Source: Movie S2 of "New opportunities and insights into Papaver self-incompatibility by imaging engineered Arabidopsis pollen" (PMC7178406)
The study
The authors use Arabidopsis pollen engineered to express the poppy pollen self-incompatibility (SI) protein PrpS, add the matching stigma protein PrsS in vitro to induce SI, and follow cellular events with genetically encoded fluorescent probes.

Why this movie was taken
Earlier work on actin during SI relied on fixed, phalloidin-stained pollen tubes at a few time points; this is a live recording of the actin cytoskeleton. One in vitro-grown Arabidopsis pollen tube from a line with high PrpS1 expression is shown in a single greyscale panel. The signal is Lifeact-mRuby2, which labels filamentous actin (F-actin). Recombinant PrsS1, an incompatible match for PrpS1, is added at 00:00. Confocal time lapse at 15 frames per min (one every 4 s); the printed clock (min:s) runs from 00:00 to 07:56. Scale bar 5 µm. Whether the frames are single planes or projections is not stated for the movie.

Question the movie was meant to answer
Does the organisation or dynamics of F-actin in the pollen tube change after PrsS1 is added, and if so how, when and where?

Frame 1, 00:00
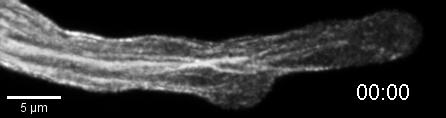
A pollen tube is a single cell that elongates only at its tip, and actin organises the delivery of material there. In growing tubes generally, myosins carry organelles and wall-building vesicles along long actin bundles in the shank, while a dynamic fringe or mesh of finer filaments near the apex helps direct vesicles to the growing membrane. This Arabidopsis tube carries the poppy receptor-like protein PrpS1 and has just been given its incompatible partner, PrsS1. In poppy, that match triggers Ca²⁺ influx, growth arrest, actin depolymerisation and later F-actin foci, so the movie asks how soon and where this tube's actin responds.

At 00:00 the tube still has the polarised actin layout of a working tube. Lifeact-mRuby2 marks thick, nearly parallel cables along the shank, both deep in the cytoplasm and at the cortex, as the close-up shows. Toward the apex the cables thin out and give way to fine, short filaments and faint specks, with no obvious dense subapical fringe. A side bulge behind the tip also holds only fine, weakly labelled actin; it may reflect an earlier change in growth direction or a second growth site. No large actin foci are evident. One frame cannot show whether the tip is growing or the filaments are turning over.

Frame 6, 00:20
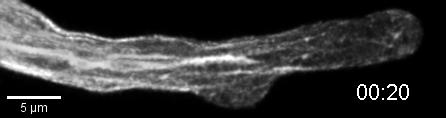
The tube's actin is remodelling within seconds, but its overall layout is intact, so PrsS1 has not yet caused visible loss of F-actin. Beside the bulge, a forked cable resolves over about 8 s into two separate, roughly parallel cables. The more central one then becomes thicker and brighter, while its apex-facing end changes from frame to frame. Filaments zippering together, or sliding as myosin-driven streaming pulls on them, would produce this, and actin cables in healthy pollen tubes also rearrange this fast. A cable drifting through the focal plane could look similar, so this is not yet evidence of SI.

Toward the apex, fine filaments come and go. A few brighter short filaments or specks lie in the tip at 00:20, too briefly to call foci. The tip makes no measurable advance in these 20 s, so the tube is growing very slowly or not at all; without a pre-treatment recording, that cannot be attributed to PrsS1.

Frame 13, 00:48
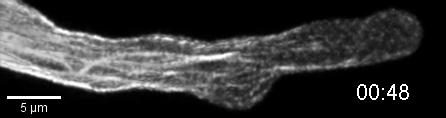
The tube's fine apical actin is turning over quickly and now looks sparser, while most shank cables persist. From 00:24 to 00:32 a thin bundle builds up across the apical dome, curving from one flank toward the other. By 00:40 only short pieces remain, and by 00:48 the apex holds mainly faint specks. Assembly followed by severing and depolymerisation would explain this, though the bundle may have moved out of focus. Healthy pollen tips also turn actin over in seconds, so one such cycle is not yet an SI response.

The bright central cable thins and its apex-facing end retreats by 1–2 µm, while the cable nearer the bulge breaks into faint segments, consistent with local disassembly or unbundling. F-actin is not simply being lost, however: fine filaments appear along the bulge's apex-facing side, and by 00:32 shank cables draw together into a V-shaped fork that is still there at 00:48. The tip still does not advance, and no stable foci have formed.

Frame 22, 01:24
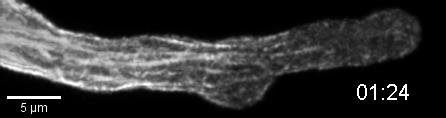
The tube is still rebuilding its shank actin rather than losing it, while the apex keeps only sparse F-actin. The V-shaped fork in the shank proves temporary: its arms meet until about 01:00, part at 01:04, and by 01:12 the apex-side arm has swung nearly parallel to the tube axis. Loss of a crosslink or overlap at the junction, followed by myosin-driven pulling, could explain this, though an arm leaving the focal plane could too.

Near the bulge, the bright central cable fades after 01:04 and merges into several thinner parallel strands, suggesting unbundling as much as depolymerisation. Fine filaments extend past the bulge toward the apex from 01:04 to 01:20, so actin can still assemble or be drawn forward there. Meanwhile, the cortical bundle along the apical neck on the bulge side, and the filaments on the bulge's apex-facing side, weaken.

The tip still does not advance and no stable foci appear. The fading near the apex could be early SI, but ordinary turnover remains possible.

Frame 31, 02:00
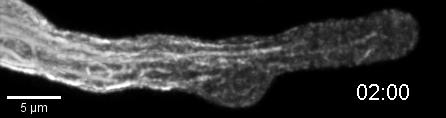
The tube is still remodelling its actin in both directions, losing and gaining filaments, with no net collapse two minutes after PrsS1. Past the bulge, a central cable brightens and reaches into the apical neck by 01:36, then thins. At 02:00 the bright segment ends roughly 3 µm further back. Disassembly, retraction or a focal shift could explain this.

The apex stays sparse until about 01:52, but by 02:00 it holds two distinct short filaments, one oblique to the tube axis. The apex can therefore still form filaments or receive them, which weakens the idea of steady depolymerisation there; alternatively, they could be fragments severed elsewhere.

In the basal shank, an oblique branch links inner cables toward the cortex and swings more crosswise, beside an actin-poor pocket that is probably a vacuole or large organelle. Nearer the bulge, some actin curves into a small loop at 02:00, perhaps around an organelle. No lasting foci have formed. The tip has not advanced; if anything it has drawn back by about 0.25 µm since 01:04, too little by itself to separate cell shortening from a small focal change.

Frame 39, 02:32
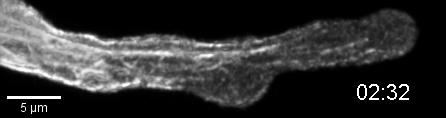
The tube's shank actin is separating into two arrangements: cables consolidate on the side away from the bulge, while bulge-side filaments lose their parallel order. Several adjacent strands give way to one thicker, brighter central cable between 02:16 and 02:32, probably by zippering and crosslinking, although better focus on an existing cable could contribute. Between that cable and the bulge-side cortex, long strands and the small loop are replaced by short, oblique, curved filaments. Severing, or buckling under uneven myosin pull, could produce this. It could be an early SI change, but half a minute of local disorder is weak evidence.

The cortical bundle on that side persists but looks more broken by 02:32. At the apex, the two short filaments are gone by 02:04, so they were transient. Broken longitudinal strands then appear along the bulge-side half of the apical neck by 02:28, so F-actin can still form or be drawn forward there. The tip has not advanced, and no stable foci have formed.

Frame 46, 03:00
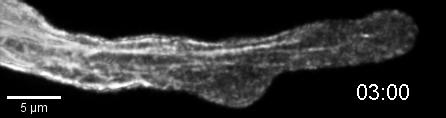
The tube is concentrating its shank actin into fewer, longer cables, while the cytoplasm between them loses filaments. The central cable becomes smoother and more continuous past the bulge, and a finer strand runs on through the apical neck in most frames, so long-range tracks are still being maintained three minutes after PrsS1. Bundling of neighbouring filaments probably contributes.

On the bulge side, the short, oblique filaments seen at 02:32 largely disappear by about 02:52. They leave an actin-poor strip beside the central cable and a few thin, more lengthwise strands, while the cortical bundle persists and looks brighter by 03:00. The earlier disorder was therefore short-lived, which weakens it as an early SI sign. Selective loss of fine actin is possible, but a vacuole or large organelle moving in could also exclude filaments.

At the apex, a curved filament near the dome at 02:40 fades within seconds, the neck strand ends in a small hook at 02:56, and one bright short piece appears at 03:00. A single frame cannot make that a focus. The tip now lies about half a micrometre behind its position at 01:04, having moved back steadily, so the apex is slowly withdrawing rather than merely stalled. This happens while the long cables are intact.

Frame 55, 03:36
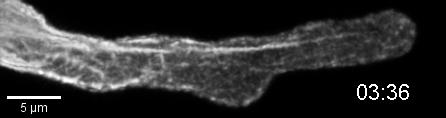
The tube keeps its long central cable but reorganises the actin on its bulge side from lengthwise strands into a crosswise, net-like arrangement. A strand running parallel to the central cable, still clear at 03:12, gives way to two crosswise filaments by 03:20. Both reach from the central cable toward the bulge-side cortex and hardly move lengthwise. The basal one is gone by 03:36, while the one nearer the bulge remains. Short, curved filaments now surround actin-poor pockets in the basal shank. Actin bent around vacuoles or organelles, or buckled and newly crosslinked filaments, could produce this. The renewed disorder makes an early SI change somewhat more plausible, but healthy tubes can also form such links.

The central cable grows more distinct as neighbouring strands fade, probably partly by bundling. At the apex, the bright piece seen at 03:00 gives way to a longer curved strand by 03:04, so it was not a stable focus. By 03:36 that strand is straighter and fainter, and fine filaments remain sparse. The tip still has not advanced.

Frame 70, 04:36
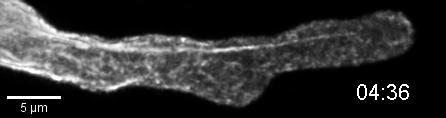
The tube's actin is shifting from fine strands toward short pieces and specks outside its main cables, the most plausible SI-like change so far. The crosswise filament near the bulge is gone by 03:44. Short lengthwise strands at the bulge's base and along the apical neck follow by 03:56, then a short, crosswise, curved filament at the bulge entrance around 04:08–04:24. By 04:36 specks and small curled filaments fill this region and extend into the formerly actin-poor bulge. Severing without full depolymerisation could produce this, as could new short filaments or a focal shift. In poppy, SI depolymerises actin before foci form, but these specks are too small and variable to call foci.

The central cable thins yet still reaches the apical neck, and the bulge-side cortical bundle persists, so breakdown is not general. In the basal shank, oblique strands partly replace the net around the pockets, so that arrangement was temporary. At the apex, short filaments still come and go, but cortical actin gathers into a bright patch at the pole of the dome by 04:32–04:36. The dome's actin pattern now also changes less over about 12 s than it did in the first two minutes, so filaments there are probably turning over or moving more slowly. The tip has drawn back further, to about 0.7 µm behind its position at 01:04.

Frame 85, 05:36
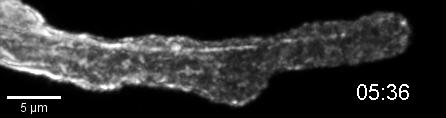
The tube's last long actin track toward the apex is weakening but still unbroken, so the SI-like change now touches the main cables as well as the fine filaments. Beside the bulge, the central cable fades from about 04:56 and by 05:36 stands out only about 60% as strongly from its surroundings. A fainter strand still continues from it through the apical neck. Unbundling or partial depolymerisation could thin the cable this way; a slight change of focus could contribute.

The bulge-side cortical bundle in the shank also changes, from a smooth band at 04:36 to an uneven, beaded one. Between the cortex and the central cable, short angled and curved filaments form and vanish within about 10 s, so actin remains dynamic. The bulge interior loses its curled filaments and keeps faint specks, while its outer cortex brightens.

More lasting actin structures now appear. Cortical patches stay around the pole of the dome, shifting and splitting, and a compact body about 0.7 µm across forms beside the central cable on the side away from the bulge by 05:24 and holds its place to 05:36. It may be an early aggregate or actin around an organelle; most other specks still vary from frame to frame. Thick basal cables remain, and the tip lies almost 1 µm behind its position at 01:04.

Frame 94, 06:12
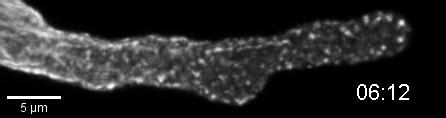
The tube's apical F-actin is collapsing into foci, the clearest SI-like change so far. Bright puncta appear around the apical dome by 05:48 and in the neck by 05:52, fill the neck by 06:00 and are distinct in and beside the bulge by 06:08, so the change seems to spread basally within about 20 s. Several dome puncta keep similar positions from 06:00 to 06:12, unlike the earlier flickering specks, and many lie at the cortex. Severed filaments probably aggregate there, as most SI foci do in other Arabidopsis tubes carrying PrpS1 (PMC9796540). In poppy, actin-binding proteins (ADF and CAP) decorate SI foci and cytosolic acidification promotes them, but this movie tests neither. Focus alone would not readily explain puncta across so much of the tube.

The central cable still reaches well into the neck at 05:44. By 06:00 it has lost its continuous basal part, leaving an isolated strand beside the bulge. The compact body beside the cable fades after 05:44, so it was not one of the lasting foci. The basal shank lags, keeping cortical bundles that are increasingly beaded, with a bright spot persisting on the bulge side. The tip is now about 1 µm behind its position at 01:04.

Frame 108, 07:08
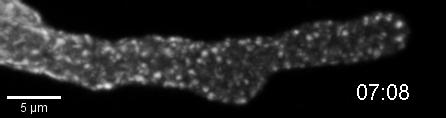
The tube's F-actin collapse has now spread into the basal shank, so foci replace filaments along nearly the whole visible tube. The isolated strand beside the bulge breaks into dots by 06:32. Foci then crowd the shank behind the bulge and, by 07:00–07:08, reach the basal region. Meanwhile, dome foci hold nearly the same positions for almost a minute, typically shifting only about 0.1 µm in 24 s, making them stable structures that are probably anchored at the cortex or too large to diffuse freely.

Basal actin does not simply fade: oblique filaments form a brief V around 06:40, and a curved filament lengthens until 06:48, then shortens into a clump with a short filament tail by 07:08. This suggests that severed or contracting filaments feed the foci, though part of it could have left the focal plane. The most basal cortical bundles persist, but weaken and fragment. The apex-to-base order could reflect a spreading signal, or thicker, more crosslinked cables resisting longer; in other SI-treated Arabidopsis tubes the cytosol nearer the tip acidifies earlier (PMC9796540), which fits the first idea. The tip has drawn back to about 1.2 µm behind its position at 01:04, and with few continuous tracks left, long-range myosin transport is probably failing.

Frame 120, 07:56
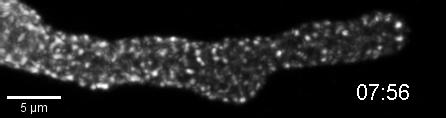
The tube is completing its conversion from cables to foci, now breaking down the last basal actin. On the bulge side, the basal cortical bundle fragments from short rods into a row of dots by 07:56, and the opposite bundle becomes shorter and beaded. Deeper in, a filament about 1.5 µm long at 07:16 condenses into a stubby bar by 07:32 and then persists. The filament tail of the neighbouring clump bends into an arc that remains. Severing plus local aggregation explains these shapes better than depolymerisation alone. Lifeact signal in the basal half has also fallen by about a third since 05:20, more than at the apex, so some filament loss is likely too, although bleaching could contribute.

Foci at the dome and bulge-side cortex move only about 0.1 µm in 24 s, so most of the tube has shifted from second-scale turnover to nearly static actin. The tip ends about 1.3 µm behind its position at 01:04 and the shank is about 0.5 µm narrower than at the start, so the cell outline has shrunk.

Overall, after minutes of ambiguous remodelling, foci appear apically from about 05:48 and reach the basal region within about 80 s. This movie has no untreated or compatible control, so attribution to PrsS1 is an inference here. It is supported by earlier work in which compatible PrsS produced no foci in Arabidopsis PrpS pollen (PMC3695568).

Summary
A pollen tube relies on actin cables as tracks for myosin-driven transport, while finer, fast-turning filaments near the apex help direct vesicles to the growing tip. At 00:00 this tube, carrying PrpS1 and just given PrsS1, has long shank cables and sparse fine apical actin. Until about 03:36 it remodels constantly: cables fork, merge, thin and re-form within seconds, without net collapse. Its central cable consolidates by 03:00 while bulge-side filaments are lost or rearranged. From about 04:36 short pieces and specks become more common, cortical actin gathers at the pole of the dome, and the central cable fades beside the bulge, though it still runs unbroken into the neck at 05:44. Stable puncta appear at the dome from about 05:48, fill the neck by 06:00, and reach the basal shank by 07:00–07:08. By 07:56 nearly all visible cables have become dots and short rods, probably through severing and aggregation. The tip never advances; from about 01:04 it draws back steadily, by about 1.3 µm in all.

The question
Yes: F-actin organisation and dynamics both change. Long cables (00:00, 01:24, 03:00) fade (05:36) and then become punctate (07:56), and second-scale turnover gives way to nearly static foci. The clear transition begins near 05:48 at the apex and reaches the basal region about 80 s later, with the last basal bundles still fragmenting at 07:56; changes at 04:36–05:36 are a plausible but ambiguous prelude. The movie answers what, when and where clearly for this tube. It answers only partly whether PrsS1 is the cause, because it shows one tube without a pre-treatment recording or an untreated or compatible control. Earlier work supports that cause: compatible PrsS gave no foci in Arabidopsis PrpS pollen (PMC3695568), and compatible Arabidopsis tubes expressing PrpS1 and Lifeact showed no actin alterations (PMC9796540). The movie cannot date growth arrest, since the tip was not advancing from the start.

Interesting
1. Foci form after a lag of nearly six minutes, then spread from apex to base, covering roughly 30 µm in about 80 s. A threshold signal such as Ca²⁺ or acidification could travel from the tip, or thick cables could simply resist longer. In other SI-treated Arabidopsis tubes, cytosolic pH falls to about 5.8 between 5 and 9 min, earlier near the tip, and foci form near that value (PMC9796540), which fits the timing here. The order is fairly certain, the cause in this tube unknown. Imaging Lifeact together with Ca²⁺ or pH sensors, or applying PrsS1 locally, would test this.

2. Foci at the dome and bulge cortex barely move, and the slowing starts before they form: the dome's actin pattern becomes more persistent from about 04:00, well ahead of 05:48. Foci may be anchored to the plasma membrane, or turnover and streaming may be running down. I am confident of the stillness, less of the early slowing, because brighter patches also make the pattern easier to follow. Photobleaching, organelle tracking and a membrane marker would separate these explanations.

3. The tube shrinks. Its tip withdraws at about 0.2 µm per minute from about 01:04, minutes before foci, so foci cannot be the initial cause. Features in the outline shift back by about 0.2 µm in the shank, 0.5 µm in the neck and 1.3 µm at the tip, as expected if the cell shortens rather than drifts, and the shank narrows by about 0.5 µm. Turgor loss or weaker actin support could explain it. In the study's brightfield movie, the tip of an incompatible tube also draws back after arrest while a mock-treated tube keeps growing, though the focus of the incompatible tube changes too. Confidence is moderate, because focus change or cortical signal loss could add to it. Volume imaging with a membrane marker and osmotic controls would test it.

